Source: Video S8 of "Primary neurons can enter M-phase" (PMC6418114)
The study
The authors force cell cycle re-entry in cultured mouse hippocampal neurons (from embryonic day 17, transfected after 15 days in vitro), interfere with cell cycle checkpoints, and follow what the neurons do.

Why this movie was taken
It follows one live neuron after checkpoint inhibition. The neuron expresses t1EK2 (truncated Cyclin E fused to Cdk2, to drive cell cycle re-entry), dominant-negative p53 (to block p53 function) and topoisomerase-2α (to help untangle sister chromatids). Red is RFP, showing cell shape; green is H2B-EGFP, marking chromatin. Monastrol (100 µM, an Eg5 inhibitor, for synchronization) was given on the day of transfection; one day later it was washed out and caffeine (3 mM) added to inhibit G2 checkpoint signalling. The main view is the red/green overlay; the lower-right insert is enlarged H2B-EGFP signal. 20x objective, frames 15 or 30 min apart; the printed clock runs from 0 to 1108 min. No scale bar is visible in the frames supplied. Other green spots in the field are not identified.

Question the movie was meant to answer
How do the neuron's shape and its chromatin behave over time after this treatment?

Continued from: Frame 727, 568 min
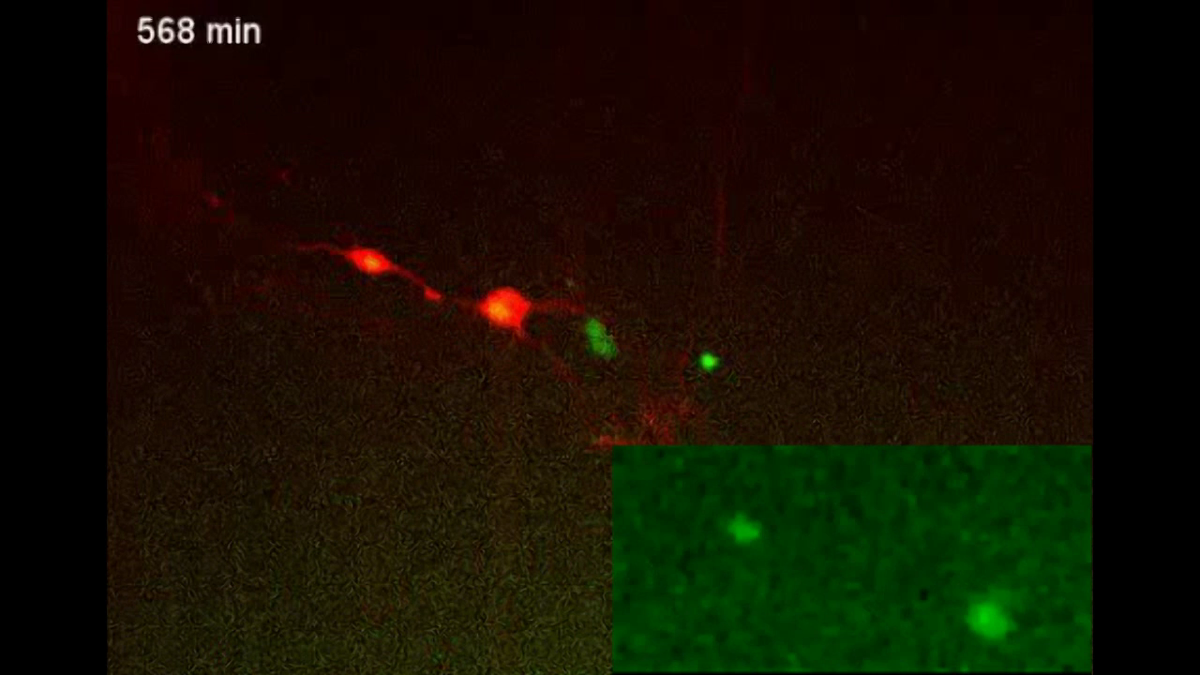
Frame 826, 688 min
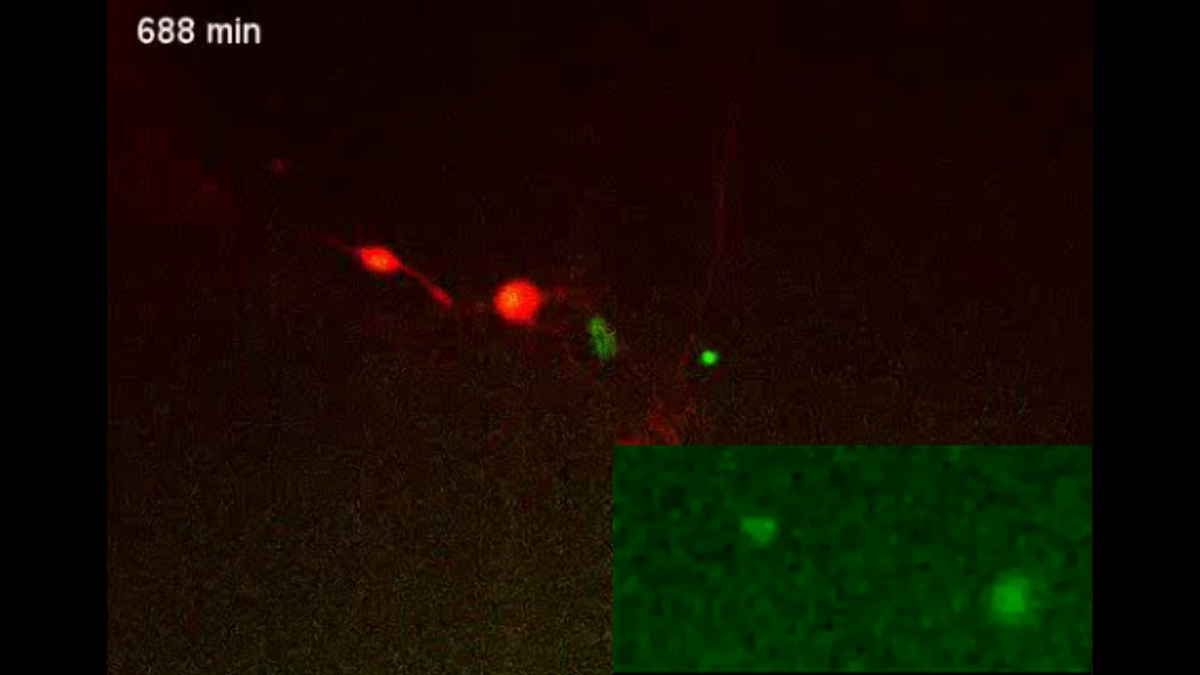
The two halves of the neuron remain separate and intact, but the rounder one seems to be withdrawing or thinning its processes. Its RFP-filled soma becomes nearly circular, and its side and lower processes fade, most clearly by 688 min. Loss of microtubule support or adhesion could do this, and early stress would look similar. Unrelated RFP structures also dim, so focus or signal loss explains part of the fading.

The old bead spreads into the slender half's strand, consistent with its contents being reabsorbed. The link to the rounder half shows most clearly around 628 min, then becomes barely traceable by 688 min. The bridge is probably thinning, but it has vanished and returned before, so abscission remains unproven.

H2B-EGFP spacing is unchanged. Both halves shift slightly toward the neighbouring unidentified nucleus, which hardly moves, suggesting they creep together, perhaps still mechanically coupled. The rounder half's chromatin stays broad and soft, the other small; neither fragments.

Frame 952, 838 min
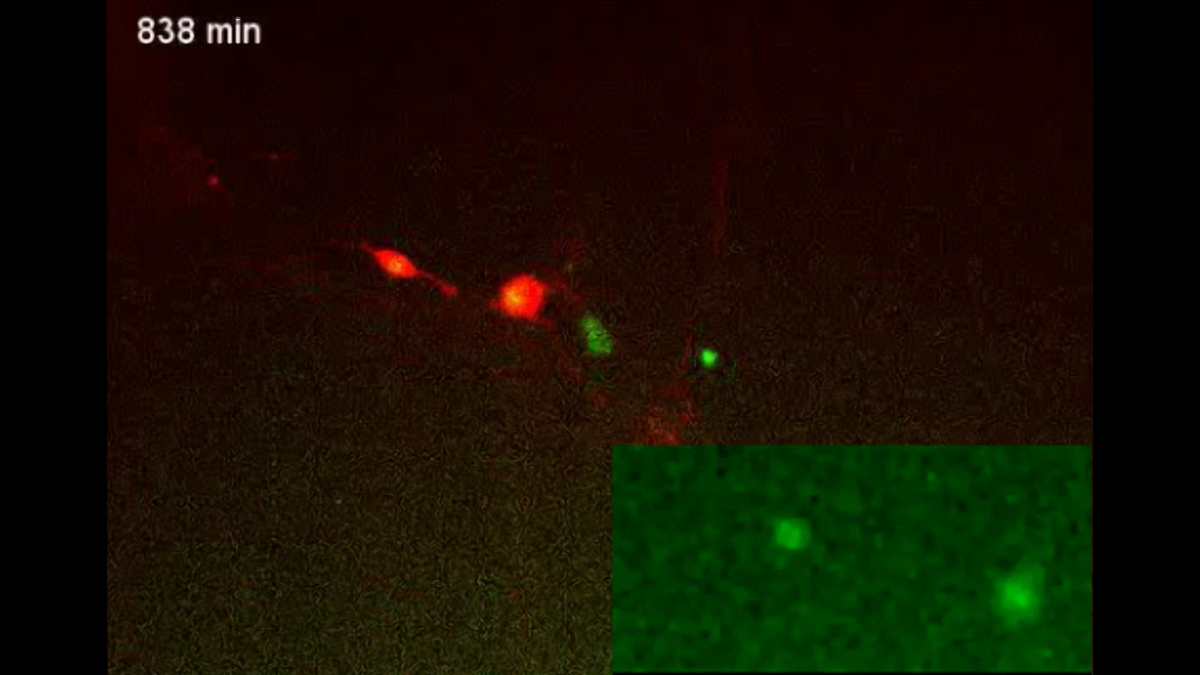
The two halves of the neuron are now drawing slowly closer, reversing their earlier separation. The H2B-EGFP spacing shrinks by about a tenth, gradually and mostly before 808 min, because the slender cell body carries its chromatin toward the rounder half. The RFP strand shortens while its blunt end near the old division site hardly moves. The strand is probably contracting against an anchor, either a substrate adhesion or a residual bridge, perhaps through actomyosin; active migration is an alternative. The slender half's opposite process also shortens.

The link across the remaining gap is barely traceable, so neither abscission nor continuity is settled. The somata do not fuse, and the furrow has not regressed.

The slender half's chromatin becomes rounder and slightly broader, possibly decondensing late. The rounder soma turns slightly angular, with short projections, so the process loss I described at 688 min was partial or partly optical. Neither half fragments.

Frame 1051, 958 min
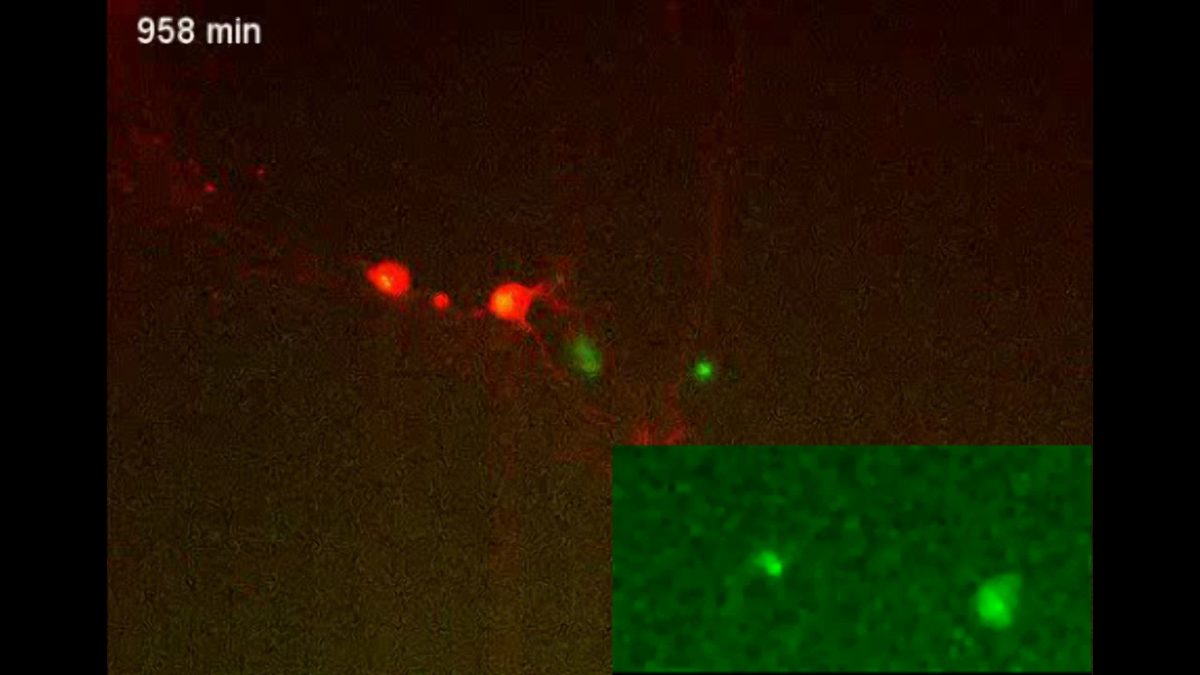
The slender half of the divided neuron is losing its strand and rounding up. Its RFP-filled strand persists through 898 min, but by 928 min the blunt end stands apart as a bead, which is round by 958 min. The soma meanwhile swells from a spindle into a near-sphere, its outline growing by more than half, and its opposite process shortens. The recording also brightens by 958 min, but the rounder half's outline hardly grows, so the rounding is real. Loss of microtubule support with continuing cortical tension could pearl a thin process this way. The soma does not recoil away from the bead, so a sudden snap under tension is unlikely. The bead carries no detectable H2B-EGFP, so it looks like a cytoplasmic remnant; a fine thread could still join it to either half.

The rounder half instead shows clearer processes on its far side from 928 min, by regrowth or better visibility, and only a faint projection toward the bead.

The slender half's chromatin is small and compact again from 868 min, so my suggestion of late decondensation was probably wrong. Compact chromatin in a rounding cell raises concern about stress or early death, though neither chromatin set fragments. The halves first part again slightly, by about 7% to 898 min, then draw together by about a tenth by 958 min as the strand is lost.

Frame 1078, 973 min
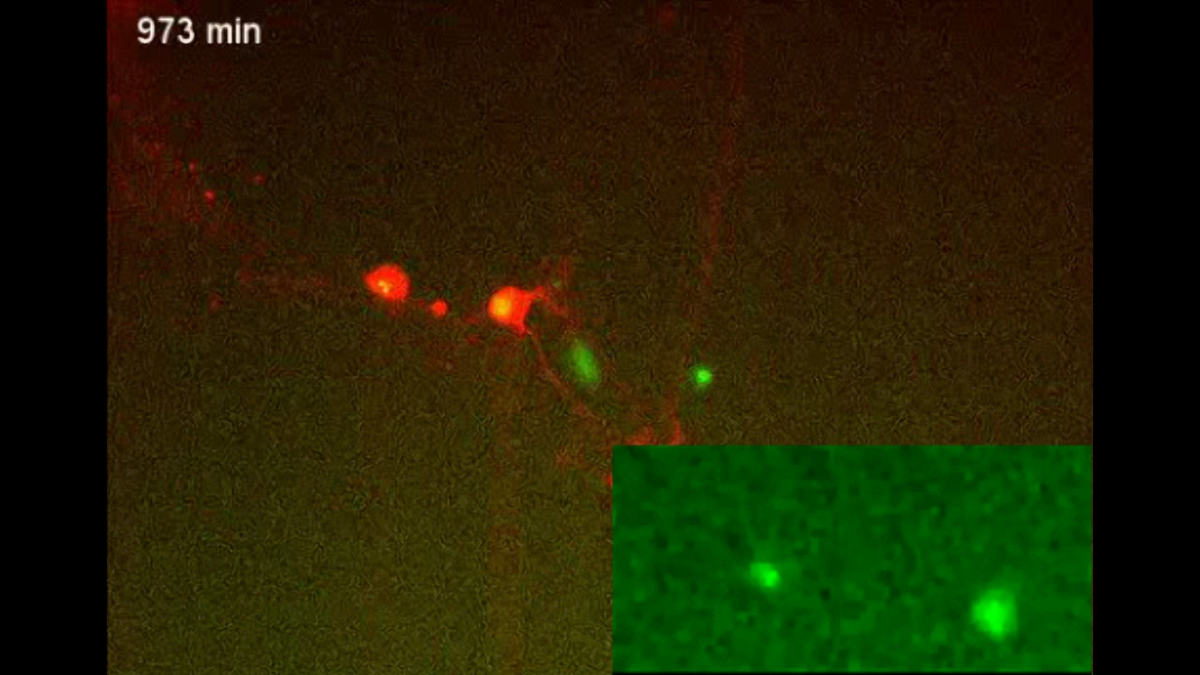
The two halves of the divided neuron hold their state over these 15 min, so the slender half's rounding has paused or slowed instead of running straight into collapse. Its RFP-filled soma stays near-spherical with a short pointed tip on the far side. The bead stays between the somata, perhaps joined to the slender half by a very faint thread, so the strand may be pearled and not fully severed. H2B-EGFP spacing is unchanged; the halves shift slightly along with the unidentified nuclei, which is field drift and not migration.

The rounder half's processes remain, and its thin lower process can be followed further past the neighbouring nucleus. Both channels are recorded brighter here, background included, while that nucleus does not sharpen, so brighter recording explains this more simply than regrowth. It may also account for the rounder half's chromatin looking more even and circular. The slender half's chromatin stays small and compact, so the concern about stress stands, but neither set fragments and neither soma blebs.

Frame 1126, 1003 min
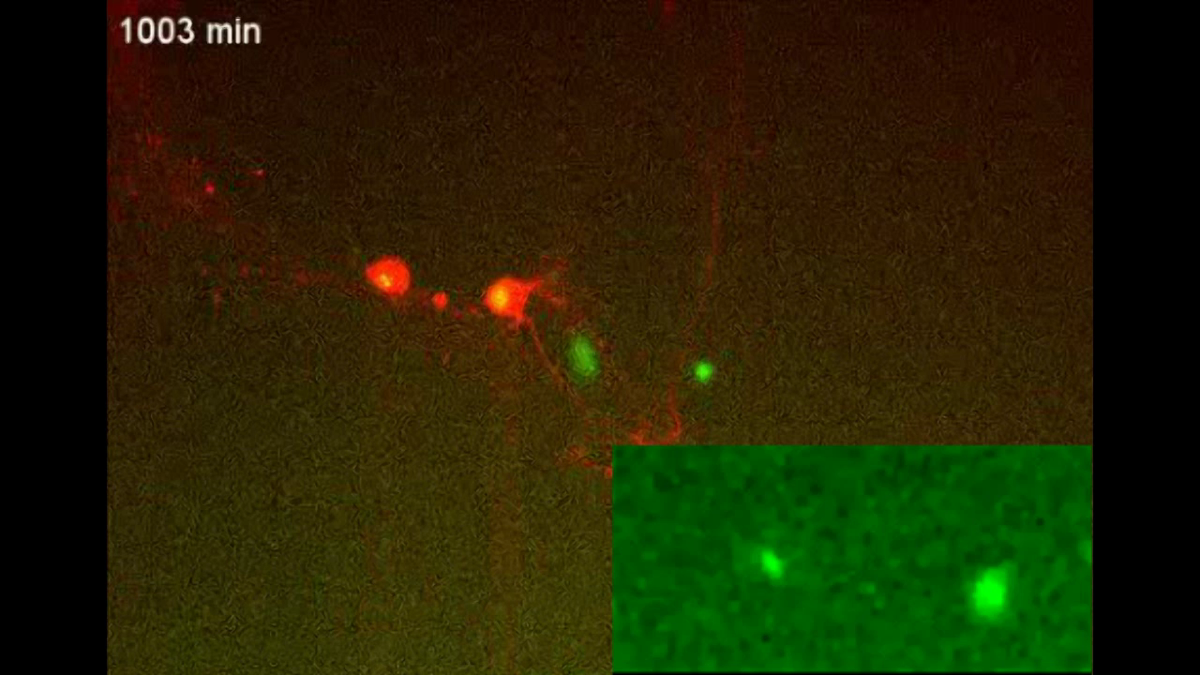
The divided neuron's two halves remain separate, and they may be resuming their slow approach. The H2B-EGFP spacing shrinks by about a twentieth in two small steps, with a slight shift of the rounder half toward its partner after allowing for the field drift shared by the unidentified nuclei. Cortical contraction or weak substrate adhesion could pull them together, but the displacement is near the resolution limit.

The slender half continues to round: its short far-side tip is blunter by 1003 min, consistent with further loss of microtubule support or adhesion. The RFP-filled bead stays between the somata without being reabsorbed, and only faint, interrupted signal leads toward either half, so abscission remains unsettled.

The slender half's chromatin reads as a small, oblique bar, still compact, while the rounder half's stays broader and its processes persist. This continuing asymmetry suggests that the slender half is the more stressed, but neither chromatin set fragments and neither soma blebs.

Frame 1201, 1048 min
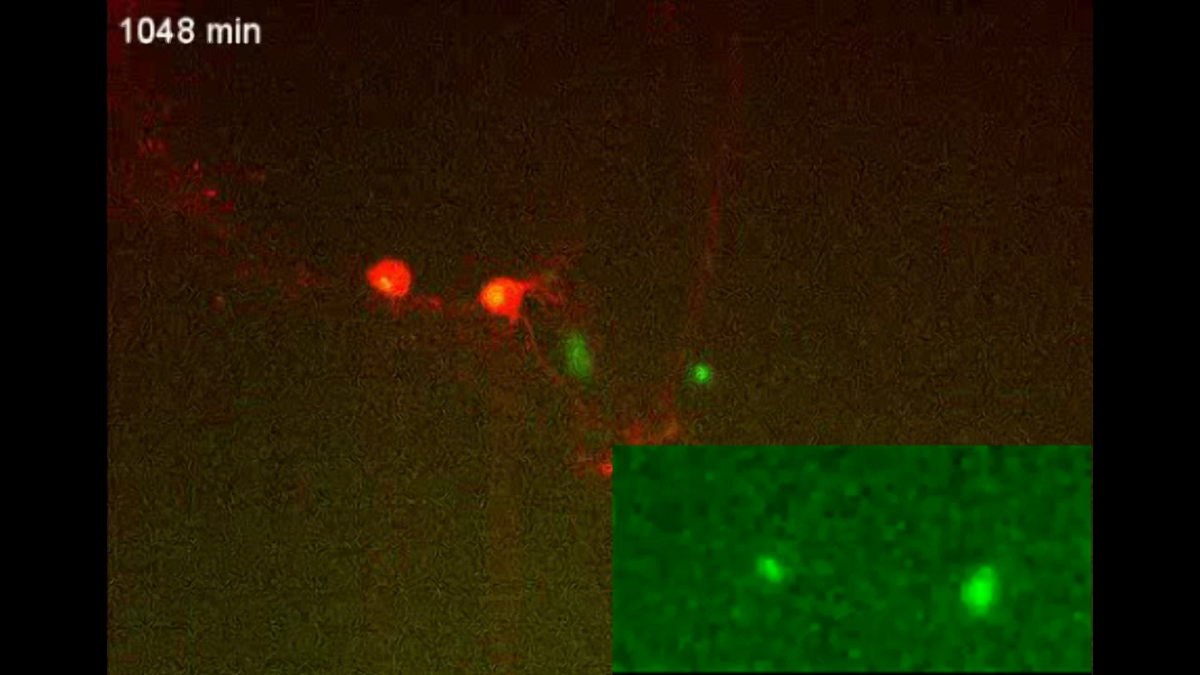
The cytoplasmic bead between the two halves of the divided neuron is being lost. It is still round and distinct at 1018 min, smaller and dimmer by 1033 min, and only a faint smear of RFP by 1048 min. A bead cut off from both cell bodies could lose its RFP through membrane leakage or breakdown, while one still joined by a thread could drain back. Neighbouring RFP processes also blur and dim at 1048 min, so focus contributes, but the bead's shrinkage starts earlier. No clear bridge replaces it, so separation looks more likely, though abscission is still not shown.

The H2B-EGFP spacing shrinks by about a twentieth before 1018 min, then holds. Both unidentified nuclei shift along with the rounder half, which is field drift. Against that field it is mainly the slender half that edges toward its partner, so weak contraction or loss of adhesion in the rounded cell remains plausible, though the step is near the resolution limit.

The slender half stays rounded with compact chromatin, and the rounder half keeps its processes and broader chromatin. Neither visibly blebs or fragments, so the rounding has still not become overt death.

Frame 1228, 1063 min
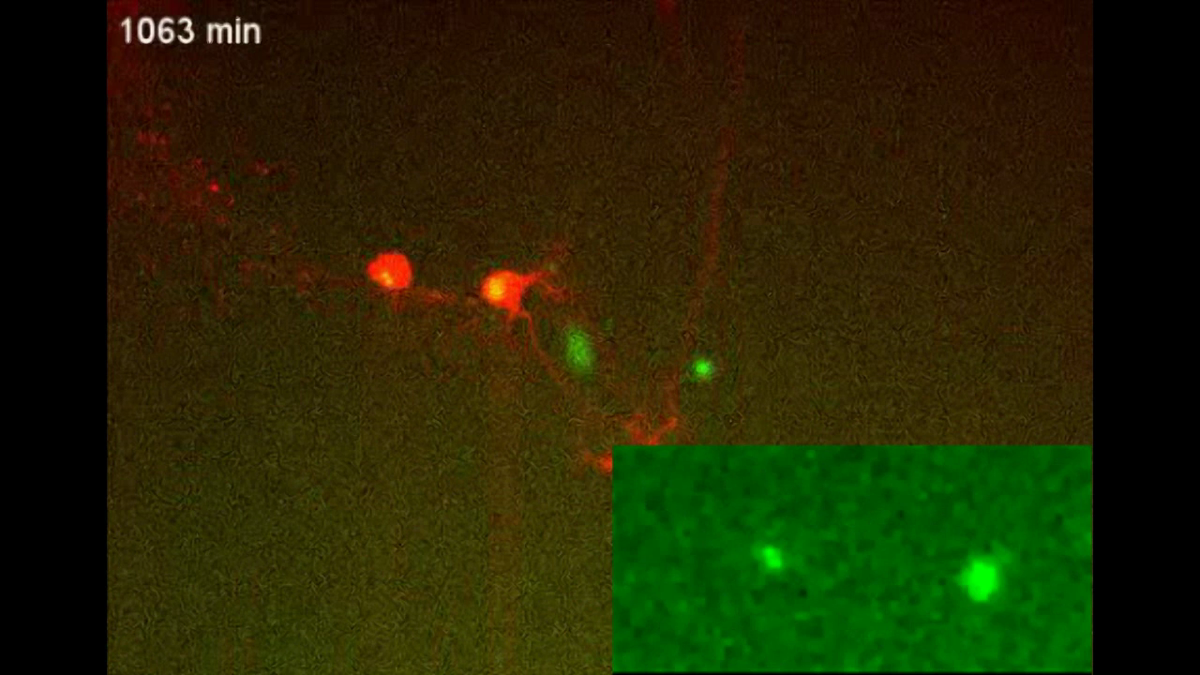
The two halves of the divided neuron hold their state over these 15 min, with the slender half still rounded but not progressing to visible collapse. Both somata shift together with the unidentified nuclei, which is field drift, and the H2B-EGFP spacing is unchanged, so neither chromatin set is being moved relative to the other.

The bead's loss now looks real: neighbouring RFP processes sharpen again, yet no round bead returns. Its place holds only a faint, diffuse RFP streak lying between the somata, which could be membrane residue, a collapsed thread or an unrelated background process. It does not form a clear bridge, so separation remains likely and abscission unproven.

The rounder half keeps its far-side and lower processes, which look clearer probably because focus improved. Its chromatin remains larger than the slender half's small, compact set. Neither set fragments and neither soma blebs, so the slender half's stress, if that is what rounding reports, remains short of overt apoptosis.

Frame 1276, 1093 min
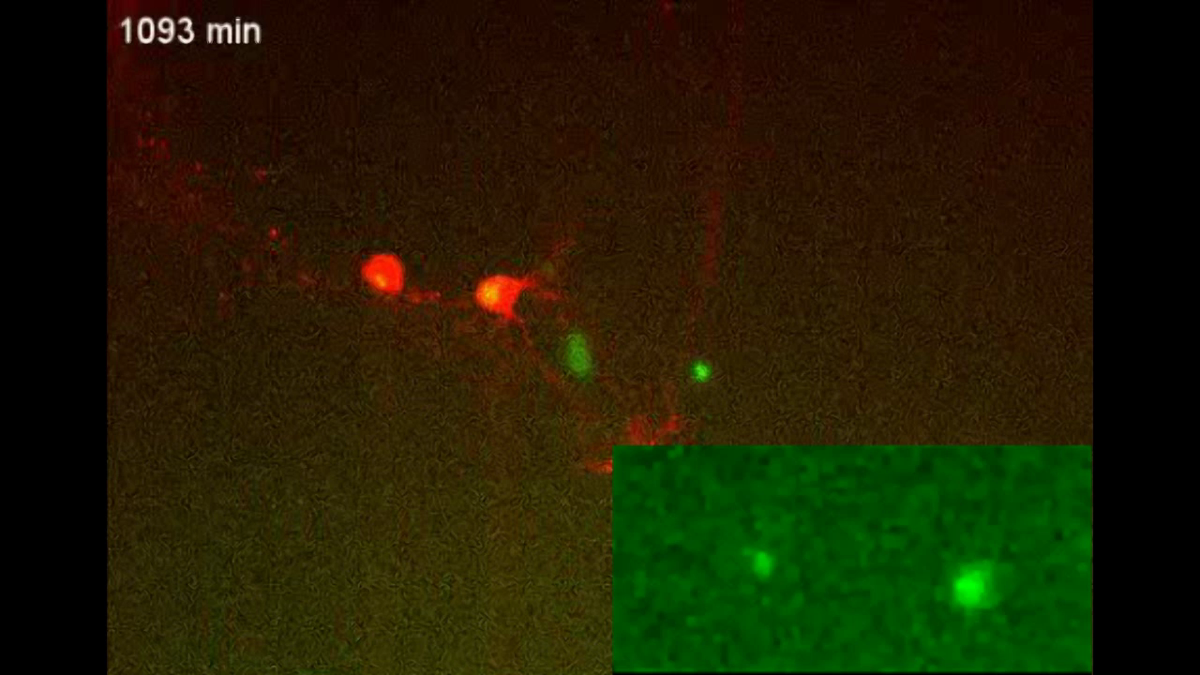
The two halves of the divided neuron keep their state, and the slender half's rounding still does not turn into collapse. Its soma stays smooth and near-spherical, and its H2B-EGFP set remains one small compact body; slight dimming is not enough to suggest chromatin loss. The rounder half's chromatin stays larger and its spacing from the other set is unchanged, so no pull is bringing the halves together.

The RFP residue between the somata now looks like a short streak beside the slender half, with a faint thread toward the rounder one from 1078 min. The lost bead may therefore have flattened or drained into a thin strand, which makes the separation I favoured after its loss less secure. A background process crossing the gap could look the same.

The rounder half keeps its far-side processes, but its lower one fades by 1093 min. Unrelated RFP structures fade too, so focus or signal loss explains this better than retraction.

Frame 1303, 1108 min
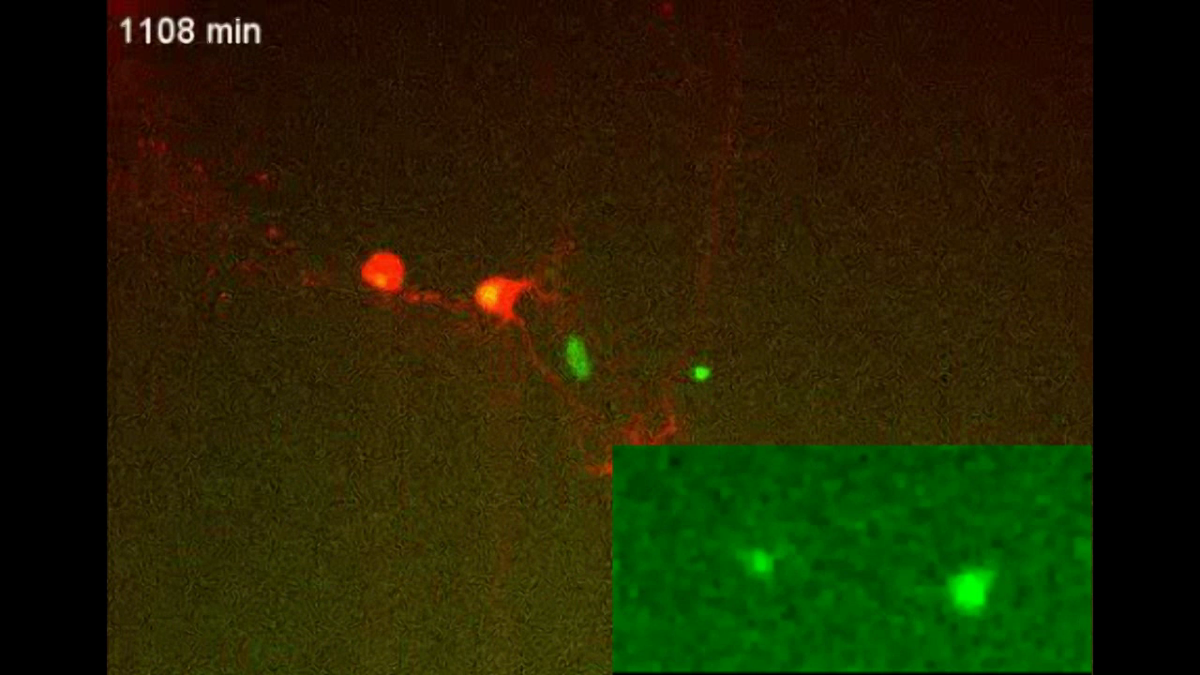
The two halves of the divided neuron are stable over this interval, but a thin connection between them is now easier to trace. The RFP streak beside the slender half continues as a beaded thread almost to the other soma. A pearled, long-lived intercellular bridge could look like this, so I was too quick to favour separation when the bead disappeared. Abscission may never have finished, although a background process crossing the gap remains possible. The lower process of the half that kept its neurites also reappears, and the unidentified nucleus sharpens, so its earlier fading was mostly focus.

H2B-EGFP still marks two unequal sets at unchanged spacing, and neither fragments. The slender half's soma is smooth and almost spherical, without blebs. Overall, the movie supports chromatin segregation and furrowing in a neuron that never rounded up beforehand, leaving two bodies that persist for about 15 hours. It does not establish equal inheritance, completed abscission or lasting viability.

